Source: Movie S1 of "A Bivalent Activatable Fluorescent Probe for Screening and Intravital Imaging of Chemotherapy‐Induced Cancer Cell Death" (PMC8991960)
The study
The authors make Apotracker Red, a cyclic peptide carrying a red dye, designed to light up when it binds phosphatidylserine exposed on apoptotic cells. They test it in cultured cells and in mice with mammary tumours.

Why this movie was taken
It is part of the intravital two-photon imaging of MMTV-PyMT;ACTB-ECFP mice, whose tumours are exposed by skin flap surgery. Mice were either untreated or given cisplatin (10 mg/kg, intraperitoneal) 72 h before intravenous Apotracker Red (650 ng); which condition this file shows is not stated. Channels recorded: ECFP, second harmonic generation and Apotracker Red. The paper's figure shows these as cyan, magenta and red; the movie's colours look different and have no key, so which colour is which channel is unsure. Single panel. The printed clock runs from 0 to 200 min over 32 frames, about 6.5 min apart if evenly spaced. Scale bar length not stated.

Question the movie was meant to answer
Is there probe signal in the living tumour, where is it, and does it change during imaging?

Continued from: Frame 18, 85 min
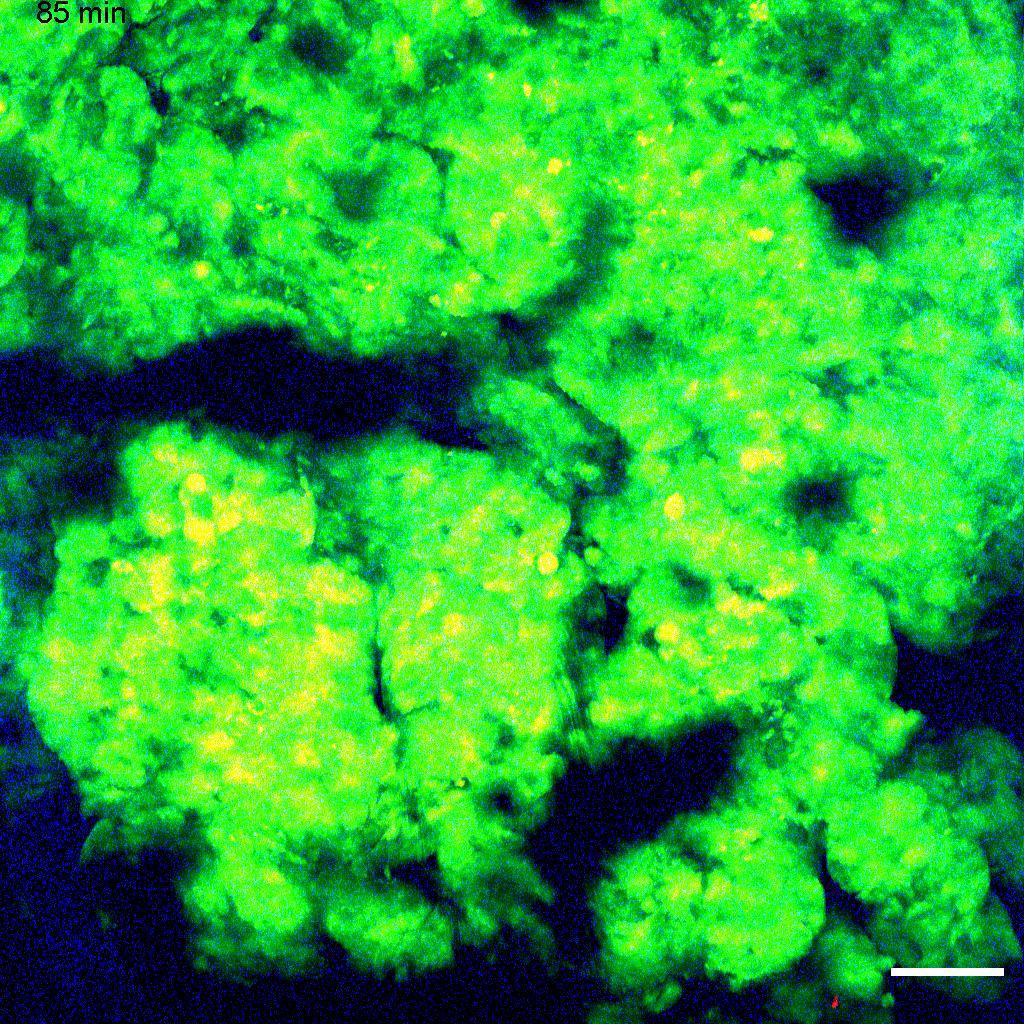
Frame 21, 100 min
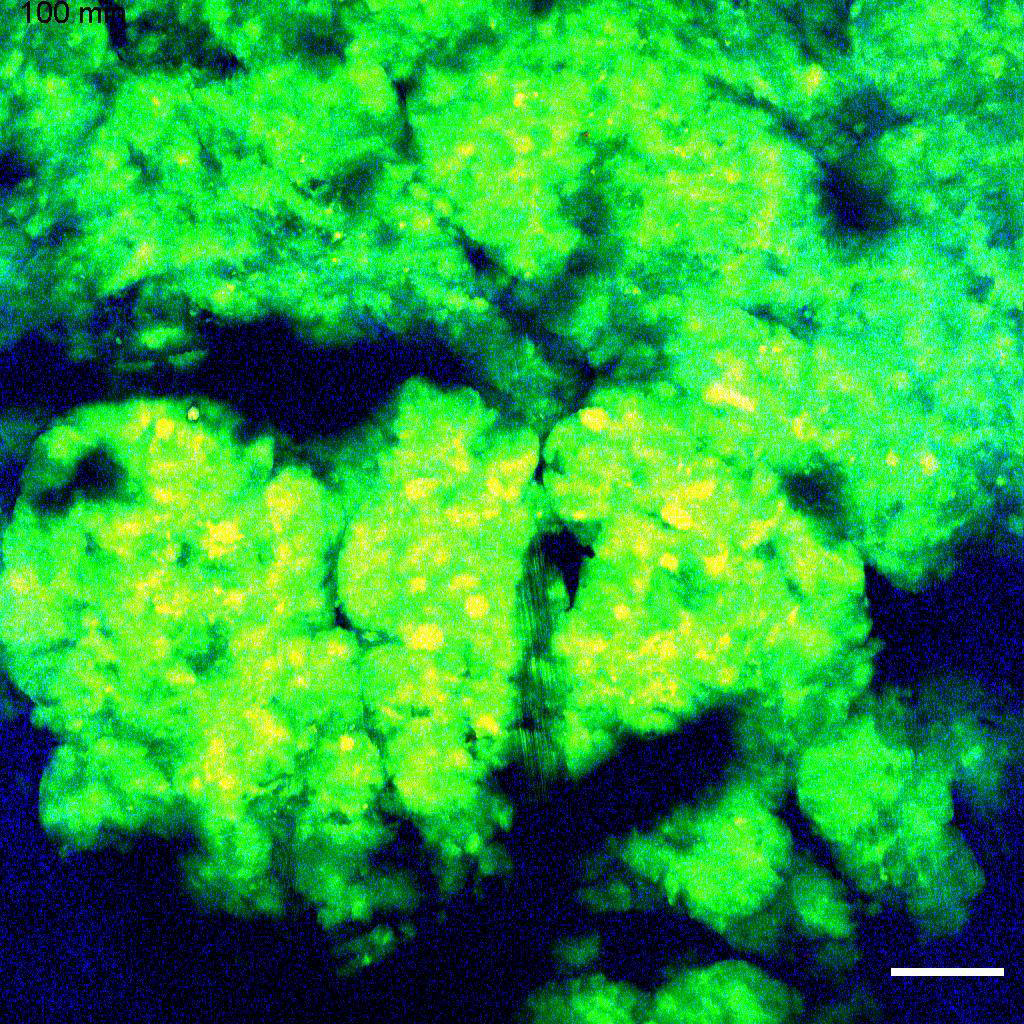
The tumour drifts only slightly until 95 min, then jumps by about three quarters of a scale bar by 100 min, bringing another section of the nests into view. During the quiet phase, the round bright cell in the nest beyond the strand-filled cleft keeps its shape, arguing against late apoptosis over those 10 min; after the jump no cell can be matched to it with confidence.

The Apotracker Red candidate speck drifts with the tissue to 95 min without obvious growth. At 100 min its expected position, below the displaced lower nest, is empty, so it has probably left the plane; this says nothing reliable about clearance. The granular material beside the slot-like gap is also no longer recognisable, so obliquely cut cells seem likelier than fragments.

At 100 min, long parallel strands fill the cleft, and elongated cells lie in the upper interstitial gap, probably fibroblasts or immune cells. The larger dark patches move only slightly during the jump, so they cannot belong to the nests. A dark hole seems to open in the left nest, but a dark patch already lay there beside the nest, again favouring a shadow. A small, ring-like bright body on that nest's edge could be a rounded immune or dying cell. The many brighter cells arrive together, so they don't show new probe binding.

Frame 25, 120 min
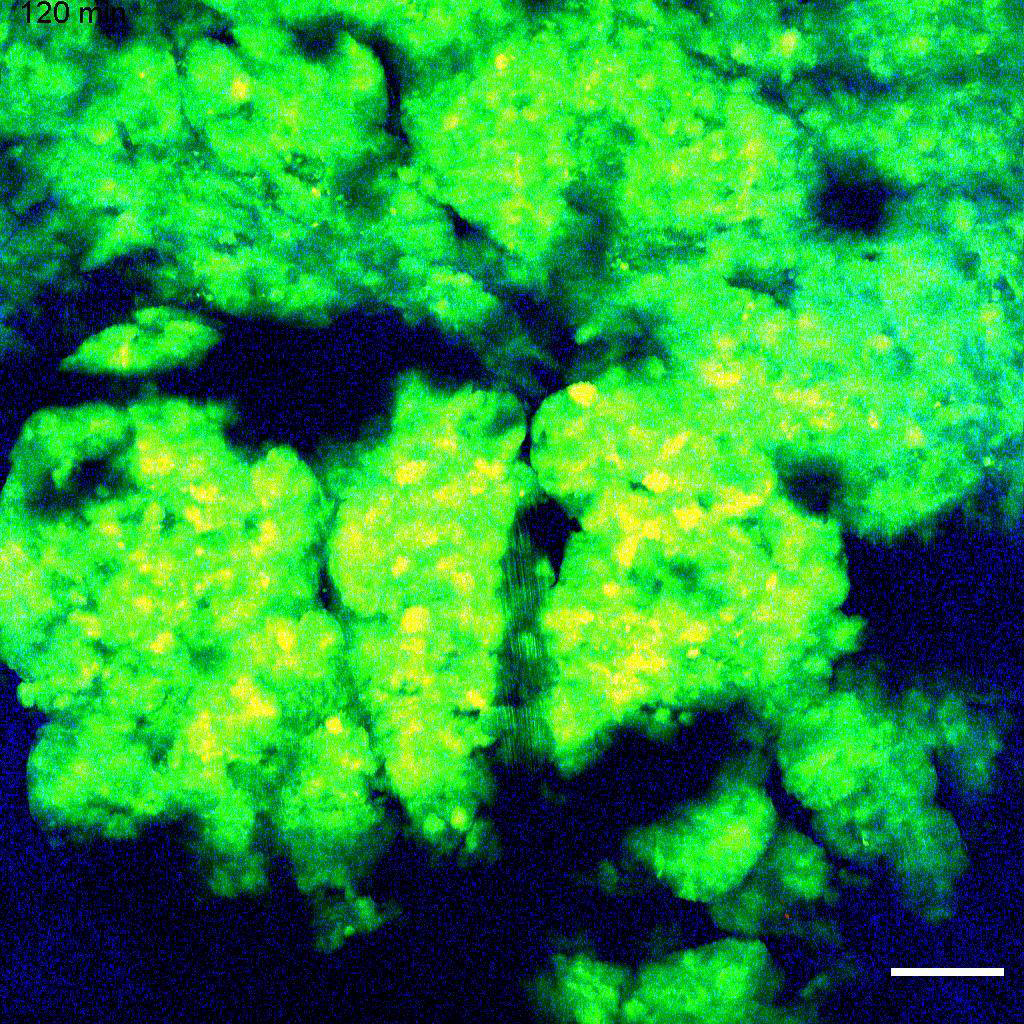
The tumour nests now drift slowly and mostly together, and this steadier tissue brings back the best Apotracker Red candidate. Two tiny, spectrally distinct specks appear beneath a lower nest by 105 min. The brighter one lies where the earlier speck should be after the tissue jump, below the same nest, so it is probably that speck returned to the plane, and one candidate has then lasted from 80 min. Both fade and only one remains detectable at 120 min, still moving with neighbouring cells. Small apoptotic bodies would fit, as would dye aggregates or debris. A related peptide, Apo-15, reached over 90% of its binding to apoptotic cells in under 10 min (PMC7423924), so abrupt appearance alone cannot exclude new binding, but the matched position favours return over a new event. Focus or bleaching could contribute to the fading.

In the upper interstitial gap, the strips I called elongated cells merge into a broad, spindle-shaped body. I now think they were the edge of a tumour-cell island coming into section. The ring-like body on the left nest is lost by 105 min, too early to call clearance.

A dim centre in the nest beside the strand-filled cleft moves with its bright neighbours, so it is probably a real small lumen or ECFP-poor cells rather than a shadow. Most nests show no visible disintegration.

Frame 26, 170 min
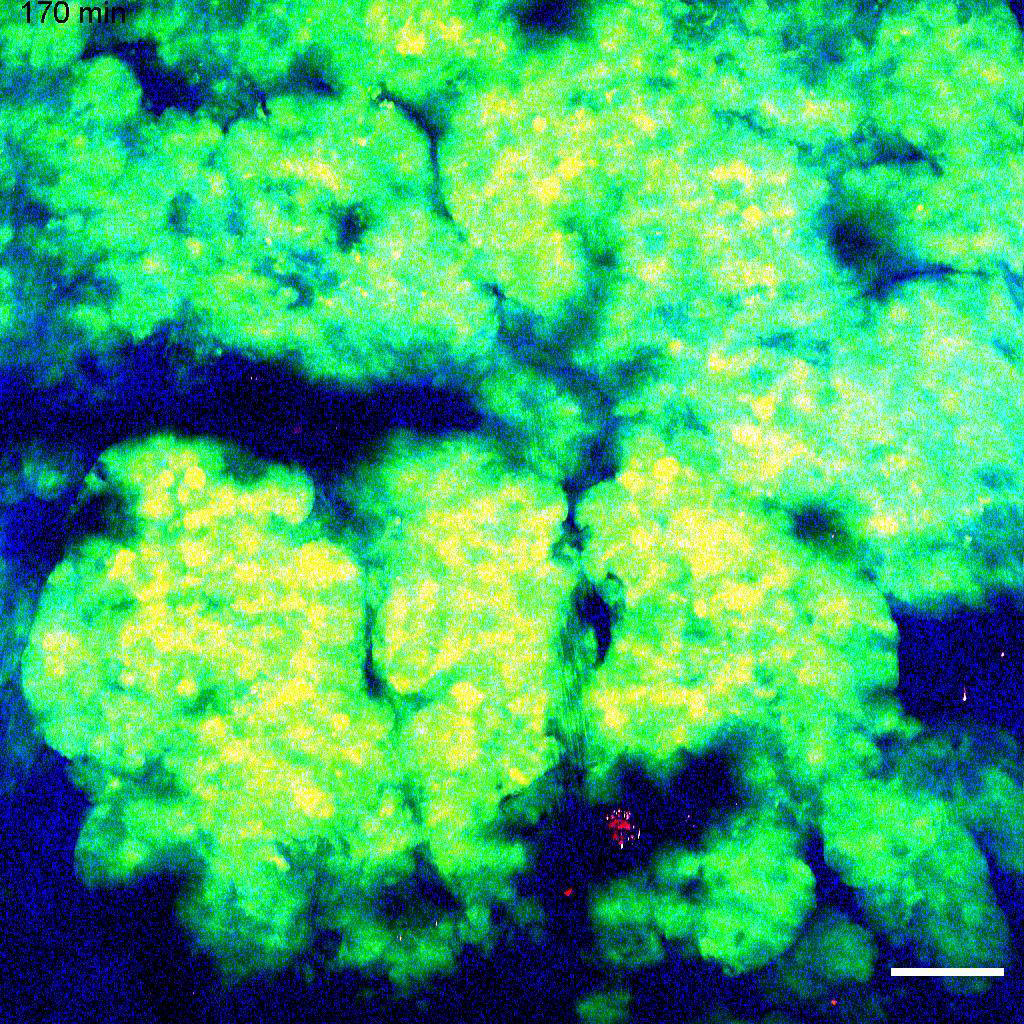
The tumour remains architecturally intact while the strongest Apotracker Red candidate yet appears in the gap below the strand-filled cleft. Compact, spectrally distinct granules cluster within a ring of bright specks, with a few isolated specks nearby and almost no ECFP around them. A fragmented apoptotic cell or a phagocyte holding its remains would fit, since both could carry phosphatidylserine-rich membrane. The outer specks are bright in all three channels, second harmonic included, so dye aggregate, autofluorescent or laser-damaged debris remains possible for them.

The clock jumps from 120 to 170 min, so I can't tell whether the cluster formed, arrived or entered a new plane. One speck does bridge the pause: it lies again below the same lower nest as at 105–120 min, as expected after the tissue shift, so it is probably the same long-lived body.

The nests have shifted together, the spindle-shaped tumour island is gone and collagen bundles are visible again in second harmonic, so the plane is probably shallower. Cells and background brighten in every channel, second harmonic most of all; depth or changed detection explains that better than probe or widespread death. The upper gap and a curved band leading from it cut a dark, vessel-like shape across the collagen, so an overlying vessel may shade part of that gap. The lower nests keep smooth borders, and rounded bright cells at the top of the left nest show no clear fragmentation.

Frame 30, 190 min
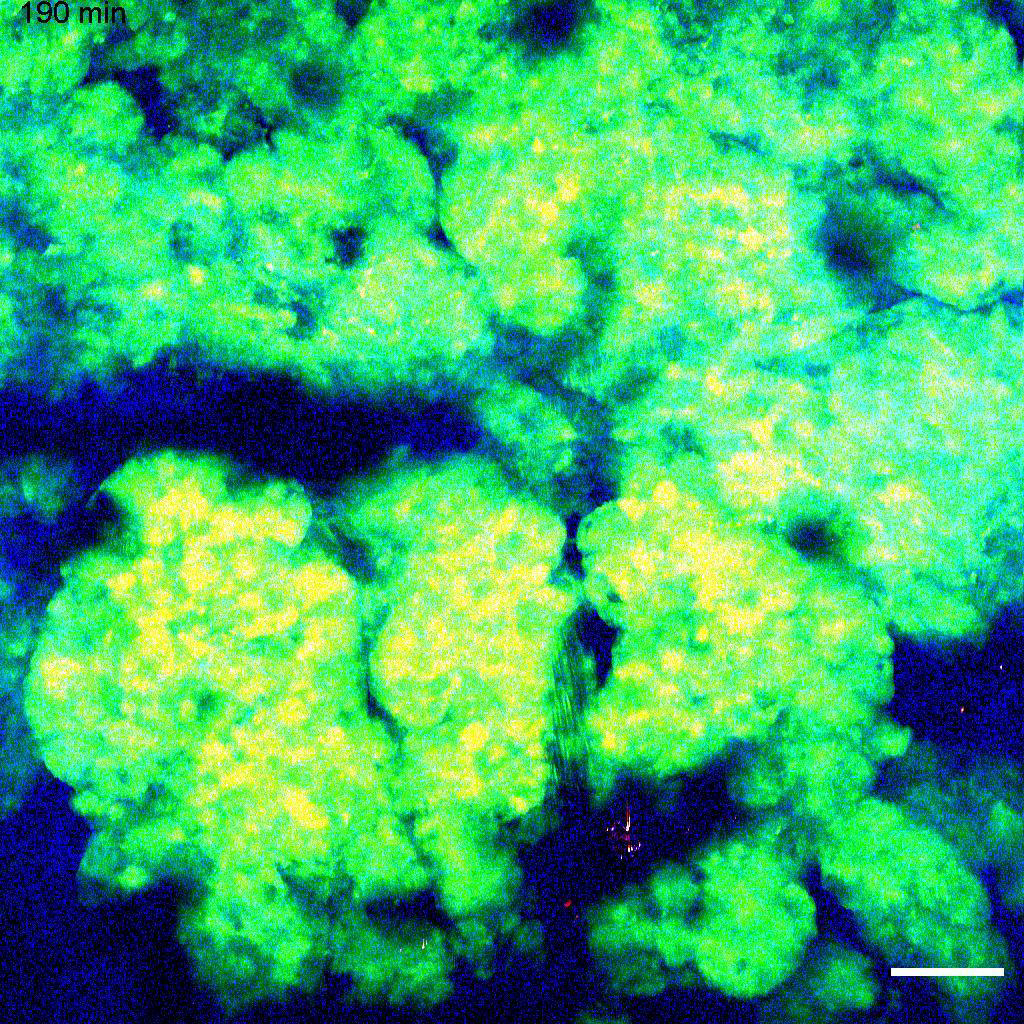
The probe-like cluster below the strand-filled cleft is losing signal, while the tumour around it stays intact. Its compact granules, my best Apotracker Red candidate, fall to roughly a sixth of their 170 min signal by 190 min, leaving faint remnants among bright specks. An isolated granule nearby keeps most of its brightness, so general bleaching or loss of the whole area is unlikely. Local dispersal of an apoptotic remnant, a thin cluster leaving focus or local photodamage could explain the fading; phagocytic degradation is possible, but I see no cell engulfing it. The outer specks do not fade with the granules; they rearrange between frames and become streaks, suggesting mobile debris or unstable emission more than a fixed cell membrane. There is still no progressive probe binding.

The nests drift together, about twice as far as the isolated granule, so the granule is probably not attached to them. The rounded bright cells atop the left nest lose their separate outlines by 180 min without visible fragments, so a section change is likelier than death. In an upper nest, a dark hole moves only about half as far as its neighbouring cells, much like the dark patches, so a shadow is at least as likely as a lumen or vessel.

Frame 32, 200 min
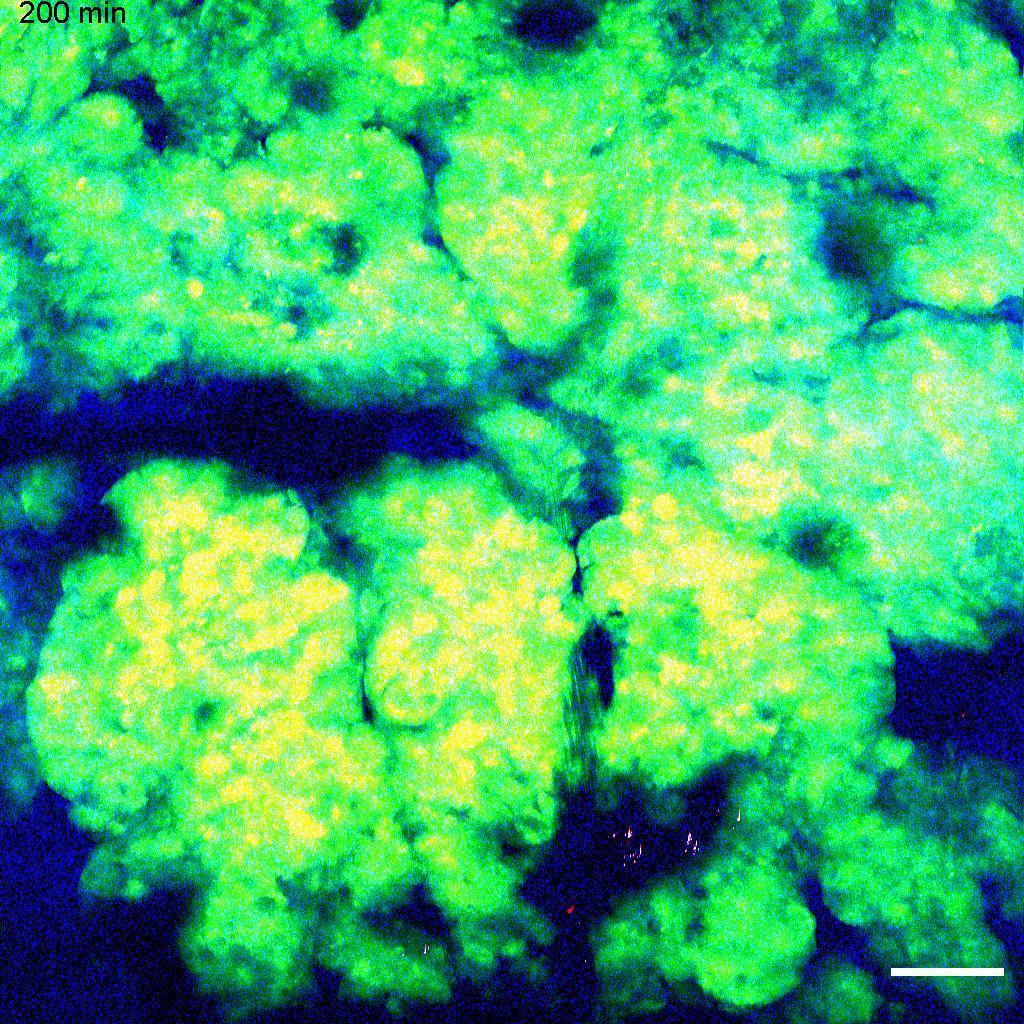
The tumour stays intact as the movie ends, but the interstitial gap below the strand-filled cleft gains a second group of bright specks. The specks emerge beside the first cluster by 195 min and strengthen by 200 min, with another streak at a nest's edge, while the surrounding nests move only slightly. Like the first cluster's outer specks, they shine in several channels, second harmonic included, and form short streaks. Apotracker Red bound to phosphatidylserine should favour one channel, so mobile debris or laser-damaged material now looks likelier than newly apoptotic cells. The first cluster's probe-like granules fade almost completely, to a few per cent of their 170 min signal, weakening my dying-cell reading of it. One isolated, spectrally distinct granule holds its brightness nearby and remains the best candidate for an apoptotic fragment here, though dye aggregate is possible.

The upper cleft narrows slightly by 200 min, but it was as narrow at 180 min, so this looks like passive fluctuation rather than nests closing together. Over 200 min, candidate probe signal is sparse, lies mainly in or beside gaps, and shows no convincing progressive binding; the treatment remains undetermined.

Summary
MMTV-PyMT carcinoma cells form cohesive nests beneath a collagen-rich surface. The fibrous channel is almost certainly second harmonic and the broad one ECFP, which the ACTB promoter drives in tumour and host cells; the third is then Apotracker Red. Live cells keep phosphatidylserine on the inner membrane leaflet. Apoptotic cells expose it, and Apotracker Red should bind there until phagocytes clear them.

Over 200 min the nests stay intact, and what changes most is their position and depth. They drift together, by over half a scale bar in the first 20 min, while collagen fades from the plane. By 30–45 min ECFP is dimmer and collagen absent, as in a deeper section, and single cells appear in the gap. Shallower tissue returns by 50 min, and further shifts come around 55, 70–80 and 100 min, the last a jump of about three quarters of a scale bar. A strand-filled cleft repeatedly reappears between the same nests. By 170 min collagen is visible again, and probe-like granules and multichannel specks lie in the gap below that cleft. The granules fade almost completely by 200 min as further specks appear. All channels are brighter late on, second harmonic included, so probe uptake is not the explanation. Larger dark patches move much less than the nests and also darken the collagen, so they are probably shadows from overlying structures.

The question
This movie answers the question partly. Candidate Apotracker Red signal is present but sparse: a spot at 0 min that leaves the field by 5 min, a tiny speck beneath a lower nest, and granules in the gap at 170–200 min. The speck is seen at 80–95, 105–120 and from 170 min below the same nest, at positions predicted by the tissue's movement, so one labelled body probably persists for over 90 min. It moves with the tumour and never grows steadily. The gap granules fade while an isolated granule nearby keeps most of its brightness, so general bleaching is unlikely. A related peptide binds apoptotic cells largely within 10 min (PMC7423924), so at 5 min intervals new binding could look abrupt; here motion, focus and the jump in the clock from 120 to 170 min prevent that reading. Nest-wide signal in the probe channel hides weaker labelling within nests. Another movie of the paper, whose condition I also do not know, holds larger compact probe-bright bodies, so sparse specks are not all the probe can show. The channels are inferred, and probe cannot be separated fully from debris, dye aggregate or autofluorescence. The movie neither identifies the treatment nor shows whether cisplatin raised cell death.

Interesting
1. One probe-like speck appears to outlast 90 min beside a nest without visible clearance. It could be an apoptotic body awaiting uptake, a body already inside a dim phagocyte, or a dye aggregate. Confidence is moderate that it is one object and low that it is apoptotic. A caspase reporter and a phagocyte marker with repeated z-stacks would decide this.

2. Parallel strands in one cleft move, tilt and fan out with the nests. They show in ECFP but not clearly in second harmonic, even when collagen elsewhere does, so elongated stromal cells or processes are likelier than collagen bundles. Confidence is moderate: collagen at an unfavourable angle to the laser's polarisation, or repeated scanning of a moving edge, could also contribute. Fibroblast, endothelial and muscle reporters, with the polarisation rotated, would test this.

3. Separate rounded and elongated cells occupy the gap at 40–45 min and barely move. They could be macrophages, fibroblasts or shed tumour cells, and one holds a brighter body that might be engulfed material. Confidence is low. Lineage reporters for myeloid and tumour cells, with a lysosome dye and Apotracker Red, would identify them and test uptake.

